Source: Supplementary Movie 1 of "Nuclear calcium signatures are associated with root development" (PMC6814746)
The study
The authors film calcium in living roots of Arabidopsis thaliana seedlings and ask whether the nuclear-envelope ion channel DMI1, known from root symbioses in legumes, has a role in calcium signalling and primary root growth without symbiosis.

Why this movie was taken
It belongs to the basic description of calcium in growing roots of 5-day-old seedlings, cited in the text for the wild type (the caption itself gives no genotype). The plants express a dual sensor: R-GECO1.2 in the nucleus (red) and G-GECO1.2 in the cytosol (green), each brighter when calcium rises. Only the red, nuclear channel is shown here, as a single greyscale panel of the root meristem region. The seedling lies in liquid medium under a coverslip; no stimulus is described. The methods give one image every 2 or 3 s. The printed clock runs from 00:00:00 to 02:00:00, most likely h:min:s. No scale bar is visible.

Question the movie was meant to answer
Does the nuclear calcium signal change in cells of a growing root over time, and if so, where, how often and for how long?

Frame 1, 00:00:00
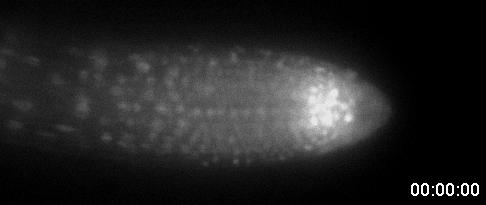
This Arabidopsis primary root makes new cells in the meristem behind its cap; their descendants are displaced shootward along files, and they elongate as they leave the meristem. R-GECO1.2 reports free calcium inside each nucleus, so the individual spots are nuclei. They line up in files through the meristem, including a regular row near the midline, and are more widely spaced, some of them drawn out lengthwise, toward the shoot, as expected where cells start to elongate.

Plant cells keep resting calcium low, and pumps restore that level after channels let calcium in. The nuclear envelope, continuous with the ER, can act as a local store. In legume symbiosis, DMI1 at this membrane is needed for nuclear calcium oscillations; the study asks whether it also works without a symbiont. The movie tests whether nuclei in an unstimulated root fire spontaneously.

At the start, a compact cluster of nuclei just behind the tip, probably columella and neighbouring initials, is by far the brightest, while most meristem nuclei are dim. The cluster may hold higher nuclear calcium, but R-GECO1.2 is a single-intensity sensor, so stronger expression or overlapping out-of-focus nuclei would look the same. Only changes in individual nuclei over time can reveal signalling.

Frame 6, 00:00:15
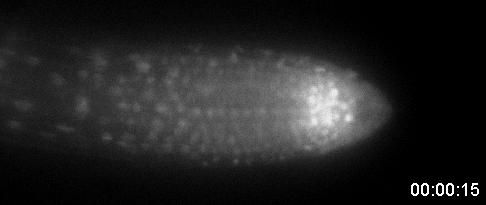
No nucleus clearly fires in these 15 seconds. The same nuclei stay bright in the cluster behind the tip, and the nuclei in the meristem files and the elongating cells keep their positions and nearly their relative brightness. The cluster's R-GECO1.2 signal sinks slightly, so its individual nuclei stand out better from the haze, and the row near the midline also looks a little fainter.

A calcium transient confined to one cell would make one nucleus depart from its neighbours. A small, shared decline instead fits either a slight fall in nuclear calcium, perhaps as the root settles after mounting or the onset of illumination, or early photobleaching of the sensor, and one intensity channel cannot separate these. The persistence of the bright cluster weakens the idea that it was caught at the peak of a brief spike lasting only seconds; a sustained calcium difference, stronger expression or overlapping nuclei remain possible.

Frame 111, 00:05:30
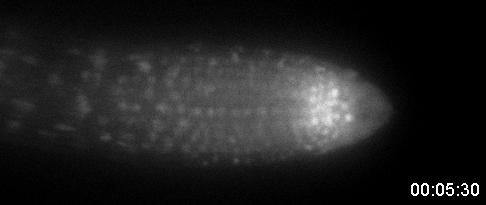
No nucleus shows a clear calcium spike over these five minutes, even at 15-second sampling, so the resting balance between calcium entry and removal seems to hold in most cells. The same nuclei stay brightest in the cluster behind the tip, and the midline row and the sparser nuclei toward the shoot keep nearly the same relative brightness. One nucleus on the cluster's flank gradually stands out more, but mainly because its surroundings fade while its own displayed signal stays near the top of the range. A calcium rise in the very brightest nuclei would be hard to see here, and spikes of a few seconds could fall between samples elsewhere.

R-GECO1.2 signal drifts down gently across the tip and meristem, with no front travelling between cells. Gradual bleaching or a slow shared fall in nuclear calcium both fit. The cluster's persistence for minutes makes a stable difference in expression, tissue thickness or resting calcium likelier than a passing signal. The tip barely advances and file spacing hardly changes, so growth is slow here, unless the movie was recentred on the tip.

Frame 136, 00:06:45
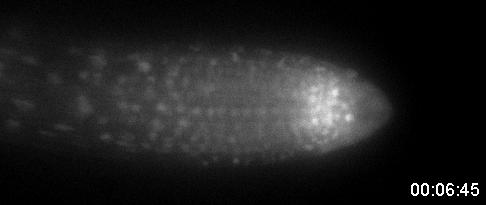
The root's nuclei remain at rest over this 75-second interval. The same nuclei stay brightest in the cluster behind the tip, including the two that stand out on its tipward side, and neither these nor the nuclei in the meristem files rise and recover. Small differences between neighbouring moments are no larger than flicker. Samples here are about 15 seconds apart, so a strong transient lasting half a minute or more in a clearly resolved nucleus should have shown. Shorter or weaker spikes, or ones hidden in the overlapping cluster, could still be missed.

The cluster's R-GECO1.2 signal is slightly lower than at the start of the interval, without any nucleus leading the change. That continues the slow decline and still fits bleaching or a small shared fall in calcium. Calcium entry and removal therefore probably stay balanced in most nuclei. If spontaneous nuclear signals occur in this root, they are likely to be infrequent or brief.

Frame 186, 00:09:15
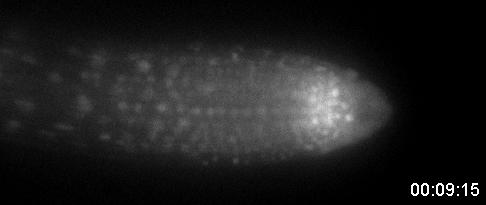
One nucleus fires: at 00:08:15, at the shootward edge of the bright cluster, its R-GECO1.2 signal jumps by about a quarter and is at baseline 15 seconds earlier and later. Calcium therefore enters this nucleus and is cleared within half a minute. No neighbour follows, so the release is probably cell-autonomous rather than part of a wave, and a shared flicker or focus change would not pick out one nucleus. Brief spontaneous spikes in single nuclei are known from the meristem of unstimulated Arabidopsis roots (PMC10112680). The nuclear envelope is a likely source, but this channel shows only the rise. A minute before, another nucleus within the cluster brightens by about a tenth over 45 seconds and fades back, too weakly to be certain.

The other nuclei stay near rest, including the isolated one on the cluster's tipward side. By the end a few midline nuclei, where the meristem gives way to more widely spaced nuclei, stand out slightly better against the haze, which a slight focus or background change could also cause. The cluster as a whole ends a little dimmer, increasingly suggesting bleaching.

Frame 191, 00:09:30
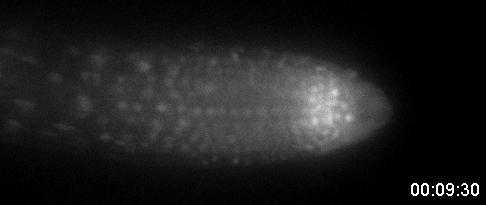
No nucleus fires over these 15 seconds, so calcium entry and removal appear to stay balanced in the cells that can be resolved. The brightest nuclei behind the tip, including the isolated one on the tipward side, hold their places and rank. The cluster's R-GECO1.2 signal looks marginally lower and softer, but several nuclei share the change and it is within flicker, so it does not show calcium falling in any particular cell.

The midline nuclei that stood out slightly at 00:09:15 are still about as distinct and have neither risen further nor clearly recovered. That makes a spike of only a few seconds an unlikely explanation for them; a small focus or background difference, or a weak sustained rise, remains possible. Nuclei toward the shoot keep their spacing, as expected because elongation would displace them very little in so short a time.

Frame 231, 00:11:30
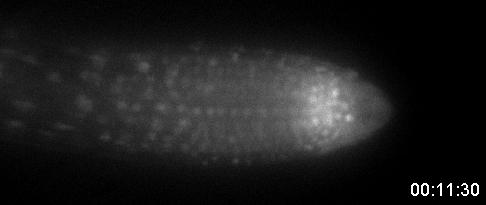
No nucleus visibly signals over these two minutes, so calcium entry and removal probably remain balanced in most of the cells that can be resolved. The isolated nucleus on the tipward side of the cluster and the bright one on its flank keep their rank. Their small fluctuations are shared with neighbours and do not build into a rise and recovery. Samples 15 to 30 seconds apart could still miss a spike of a few seconds.

The midline nuclei noted at 00:09:15 are still about as distinct, without spreading or recovering. After more than two minutes, a stable focus or background difference is likelier than a transient, though a weak sustained calcium rise is not excluded. The cluster ends marginally dimmer as a group, continuing the slow shared decline.

Spacing between nuclei toward the shoot is also unchanged. Because this would hold even if the movie were recentred, these cells elongate too little in two minutes to show here.

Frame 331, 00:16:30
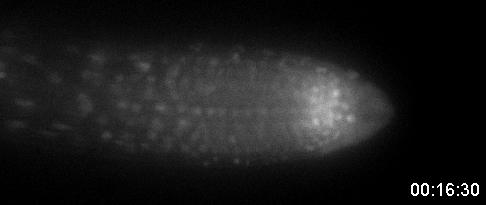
A nucleus on the flank of the bright cluster, on the same side of the midline as the isolated tipward nucleus, fires at 00:12:45. Its R-GECO1.2 signal rises by roughly 40% and is back at baseline 15 seconds later, so calcium enters and is removed within half a minute. Nuclei beside it show no comparable change, which points to release within one cell and argues against a wave, focus shift or illumination flicker. This is a different nucleus from the one that fired at 00:08:15, so the spikes are scattered among cells rather than repeated at one site so far.

The cluster and the midline row lose signal together, as bleaching would produce, with a slow fall in calcium not excluded. The tip still advances very little.

Among the elongating cells, one rounded nucleus becomes more oblong and another narrows into a streak. Plant nuclei are known to be moved and deformed by actin and myosin, but tilt or defocus could contribute. A nucleus at the shootward limit of view brightens gradually over minutes; movement into view or focus is as likely as a calcium rise.

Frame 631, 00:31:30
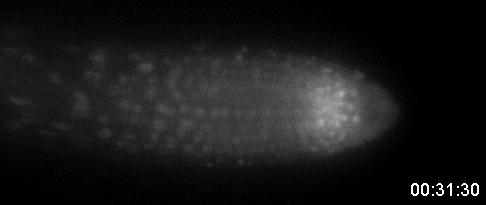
Growth speeds up while several cells release calcium into their nuclei. At 00:26:00 a nucleus on the cluster's flank brightens by about a quarter, and at 00:30:45 a bright nucleus on the opposite flank, where meristem cells start to elongate, rises by about a fifth. Each appears in one 15-second sample and is gone by the next, without its neighbours. At 00:29:30 a patch beside the isolated tipward nucleus, about twice the width of a nucleus, rises and recovers as quickly; it could be an out-of-focus nucleus or a few adjoining cells firing together. A weaker, broader rise at 00:22:45, beside the cluster's bright flank nucleus, is less certain.

The tip advances nearly four times as far as in the first 16 minutes. Nuclei in the mid-meristem move tipward by about 60% as much as the cluster, those at the transition less, while elongating-cell nuclei move individually, some shootward. The spreading cannot come from recentring alone, so cells both within the meristem and shootward of it are extending, presumably as turgor stretches loosened walls. The shootward limit's nucleus leaves the view. R-GECO1.2 keeps fading in all cells together.

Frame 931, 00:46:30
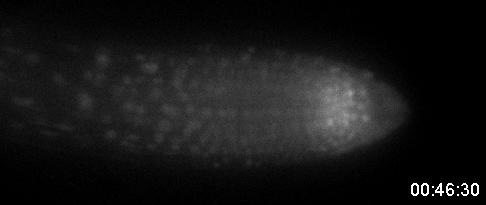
The isolated nucleus on the tipward side of the cluster now fires. At 00:37:30 its R-GECO1.2 signal rises by about a sixth, is still raised 15 seconds later and then sinks back, so this calcium rise lasts some tens of seconds. Earlier, at 00:31:45, an outermost nucleus along the mid-meristem flank, on the same side, brightens by about a third in one sample only. The two cells lie far apart and fire six minutes apart, while nuclei near each stay steady, so neither belongs to a visible wave.

The root tip advances faster, and nuclei now move tipward in graded steps. Those in the elongating cells move about a third as far as the bright cluster, those at the transition about half, and those in the mid-meristem about three-quarters. Much of the extension therefore lies between the elongating cells and the mid-meristem, with a smaller part nearer the cap. The tipward movement shared by all nuclei could be elongation of cells outside the view or drift of the whole root.

The cluster and midline row dim together, fitting bleaching, with a slow shared calcium fall possible.

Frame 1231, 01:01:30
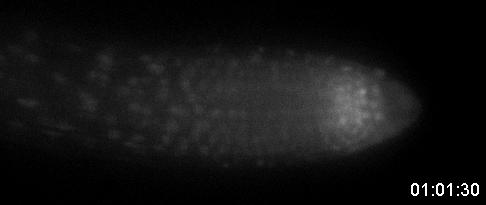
Two flank nuclei signal as the root grows faster. At 00:56:45 a nucleus near the mid-meristem flank brightens by well over a third in a single 15-second sample, a brief calcium rise confined to one cell. At 00:49:00 a weaker rise appears on the cluster's flank where the nucleus that fired at 00:12:45 should now lie, so that cell may have fired again, though it is close to the limit of detection.

The tip advances about 40% further than in the previous 15 minutes, driven mostly by cells stretching where the meristem gives way to elongating cells. Elongating-cell nuclei move tipward only a little, those at the transition about twice as far, and those in the mid-meristem and cluster further still. Mid-meristem and cluster nuclei differ by only about a fifth, so extension between them adds less. Turgor acting on loosened walls probably drives the stretching.

Among the elongating cells, one large rounded nucleus becomes a slanted oblong within about five minutes and stays so. Actin–myosin remodelling or stretching with its cell could do this, but tilt or an overlapping neighbour could look similar. R-GECO1.2 dims across the tip, which still fits bleaching.

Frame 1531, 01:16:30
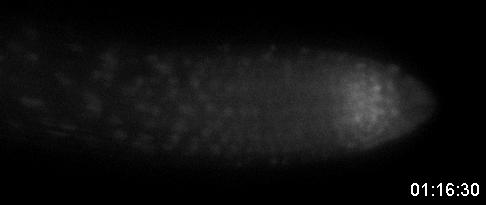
The root tip advances faster than in any earlier interval, at a nearly even pace, and its path now bends gently toward one flank. Nuclei in the elongating cells move tipward by varying small amounts, those at the transition somewhat further, and the meristem's flank nuclei and the cluster behind the tip about twice as far as the transition group. Cell stretching just shootward of the meristem therefore remains the main visible source of growth. The cluster also moves sideways gradually, the mid-meristem less, while the elongating cells show little consistent sideways movement. Slightly unequal elongation on the root's two sides could steer it this way, but a push against the coverslip or settling of the mounted root would look similar.

No nucleus clearly rises and recovers in samples every 15 seconds, although spikes came both from the cluster and from the flanks earlier. Fast growth therefore does not need a spike visible at this sampling, and very short or weak signals could be missed. The isolated tipward nucleus softens as the whole cluster loses R-GECO1.2 signal, which still fits bleaching with a small focus change. The bend has no visible sustained nuclear calcium difference between the flanks.

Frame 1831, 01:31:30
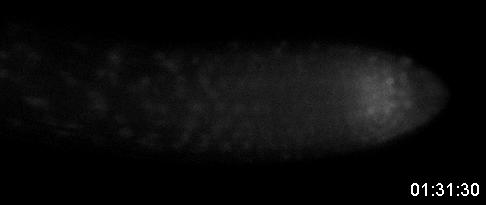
The outermost nucleus on the mid-meristem flank, the same one that fired at 00:31:45, signals twice. At 01:22:30 it brightens by about half and falls back within about half a minute. At 01:24:45 its R-GECO1.2 signal doubles within 15 seconds, then declines slowly over about six minutes into background. Neighbouring nuclei do not sharpen or brighten, so a calcium rise in this cell is likely. The abrupt start fits calcium entry; the long tail suggests slow removal or continued entry, although movement of the nucleus could contribute.

The root tip keeps growing, slightly less fast than before. Most elongating-cell nuclei move tipward by roughly a third to a half as much as the meristem's flank nuclei, those at the transition fall between, and the cluster goes slightly further. The bend continues toward the opposite flank from the signalling nucleus, with sideways movement largest at the tip. Sustained unequal elongation of the two sides fits, but a push from the coverslip remains possible.

Elsewhere the nuclei fade together, and tissue and dim surroundings lose signal alike, so a falling background adds to bleaching. Many transition nuclei sink toward background, so weak signals there are increasingly hard to exclude.

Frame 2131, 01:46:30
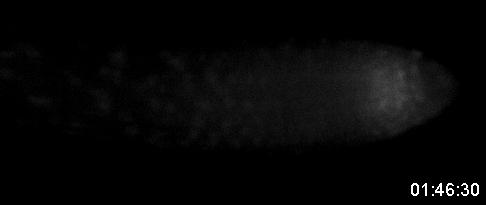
The isolated nucleus on the tipward side of the cluster fires again, about an hour after its rise at 00:37:30. By 01:36:45 its R-GECO1.2 signal has jumped by about 70%, making it the brightest nucleus of the root; it is still high at 01:37:00 and nearly back by 01:37:30. Calcium therefore enters within 15 seconds and is cleared over some 45 seconds, while neighbouring nuclei stay steady. The fast rise, slower recovery and single cell are what nuclear calcium release would give, and not focus or bleaching. At 01:43:00 a small spot at the root's edge, on the same flank as most earlier spikes and between mid-meristem and cluster, lights up in one sample, probably a nucleus in an outer cell.

The root tip grows somewhat more slowly and continues to bend toward the other flank. Nuclei in the elongating cells move tipward by roughly half as much as those of the mid-meristem, which advance almost as far as the cluster. The tip swings sideways nearly twice as far as the mid-meristem, and the elongating cells hardly shift. Greater elongation along the opposite side could produce this, but coverslip contact remains possible. Elsewhere R-GECO1.2 keeps fading.

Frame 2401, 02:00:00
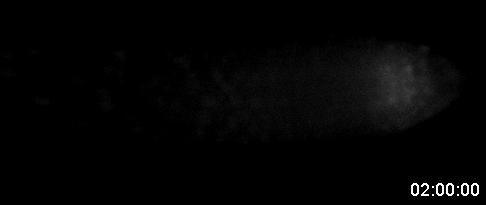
The root tip keeps growing and bending toward the same flank to the end of the movie, though more slowly than around the middle of the second hour. Most resolvable nuclei in the elongating cells move tipward much less than the cluster behind the tip, so turgor-driven stretching between them probably still supplies most of the visible advance. The cap swings sideways while the elongating cells barely shift. This continued turning fits unequal elongation of the two sides, though coverslip contact remains possible.

No nucleus clearly rises and recovers in this last stretch. R-GECO1.2 fades everywhere, leaving most elongating-cell and transition nuclei at or near zero, while a few cluster nuclei remain recognisable. A falling background together with bleaching, perhaps with focus loss as the root bends, explains this more simply than a root-wide calcium fall, which cannot be excluded. A weak spike would now be lost in the faded tissue.

Over two hours, growth has thus gone along with scattered calcium spikes in single nuclei, mostly of tens of seconds or less, rather than with a signal shared by the whole meristem. The late silence is weak evidence that the nuclei have stopped firing.

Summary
In this root, the meristem supplies cells that elongate as they are displaced shootward, while single cells now and then release calcium into their nuclei. R-GECO1.2 shows at least 12 clear rises, the first at 00:08:15 and the last at 01:43:00, mostly in the cluster behind the tip (probably columella and neighbouring initials) and along the meristem's flanks. Neighbours stay steady, so these are separate cell signals and not a wave. The isolated nucleus tipward of the cluster fires at 00:37:30 and, most strongly, at 01:36:45. An outermost flank nucleus fires at 00:31:45, 01:22:30 and 01:24:45. Growth is almost nil at first, speeds up gradually to a maximum around 01:05 to 01:20, then slows. Much of it comes from stretching between the elongating cells and the mid-meristem, presumably by turgor on loosened walls, with some within the meristem. From about an hour the tip also turns toward one flank. R-GECO1.2 fades throughout, probably through bleaching and later also falling background.

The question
Yes, nuclear calcium changes, locally and irregularly. The 12 clear events come from nine places, about six per hour in the visible root, with weaker candidates at 00:07:15, 00:22:45 and 00:49:00. Most are gone within half a minute, because the samples 15 seconds before and after are at baseline. The isolated nucleus takes some 45 seconds at 01:36:45, and the flank nucleus at 01:24:45 rises within 15 seconds but decays over about six minutes. The two nuclei that clearly repeat do so after intervals of 2 to 59 minutes, so this is no regular oscillation. No event was secure among elongating cells. The count is a minimum: samples 15 seconds apart miss short spikes, the brightest nuclei start near the top of the display, and faded tissue hides late ones. Single-nucleus spikes are also known from similar recordings of Arabidopsis meristems (PMC10112680). With no stated genotype or comparison, the movie cannot test DMI1's role.

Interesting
First, most spikes lie on one side of the midline, the side that becomes the outer side of the later bend. I am sure of the positions but not of a link to bending, because one root, uneven focus and few events could give this by chance. Counting spikes on both flanks of many roots, straight and bending, in optical sections would test it.

Second, the outer flank nucleus shows a brief rise and, two minutes later, a long one. I am fairly sure it is calcium, since its neighbours do not change. The cell may have been slow to clear calcium, perhaps because it was stressed or dying, which is a guess. Adding the cytosolic signal and a viability dye would separate these.

Third, the tip speeds up over the first hour, yet the fastest stretch, from 01:01:30 to 01:16:30, has no clear spike. Recovery from mounting may explain the acceleration, and drift could contribute. I am sure of the timing but not of its meaning; tracking growth and spikes together in many roots, with varied recovery time and light, would show whether they are related.

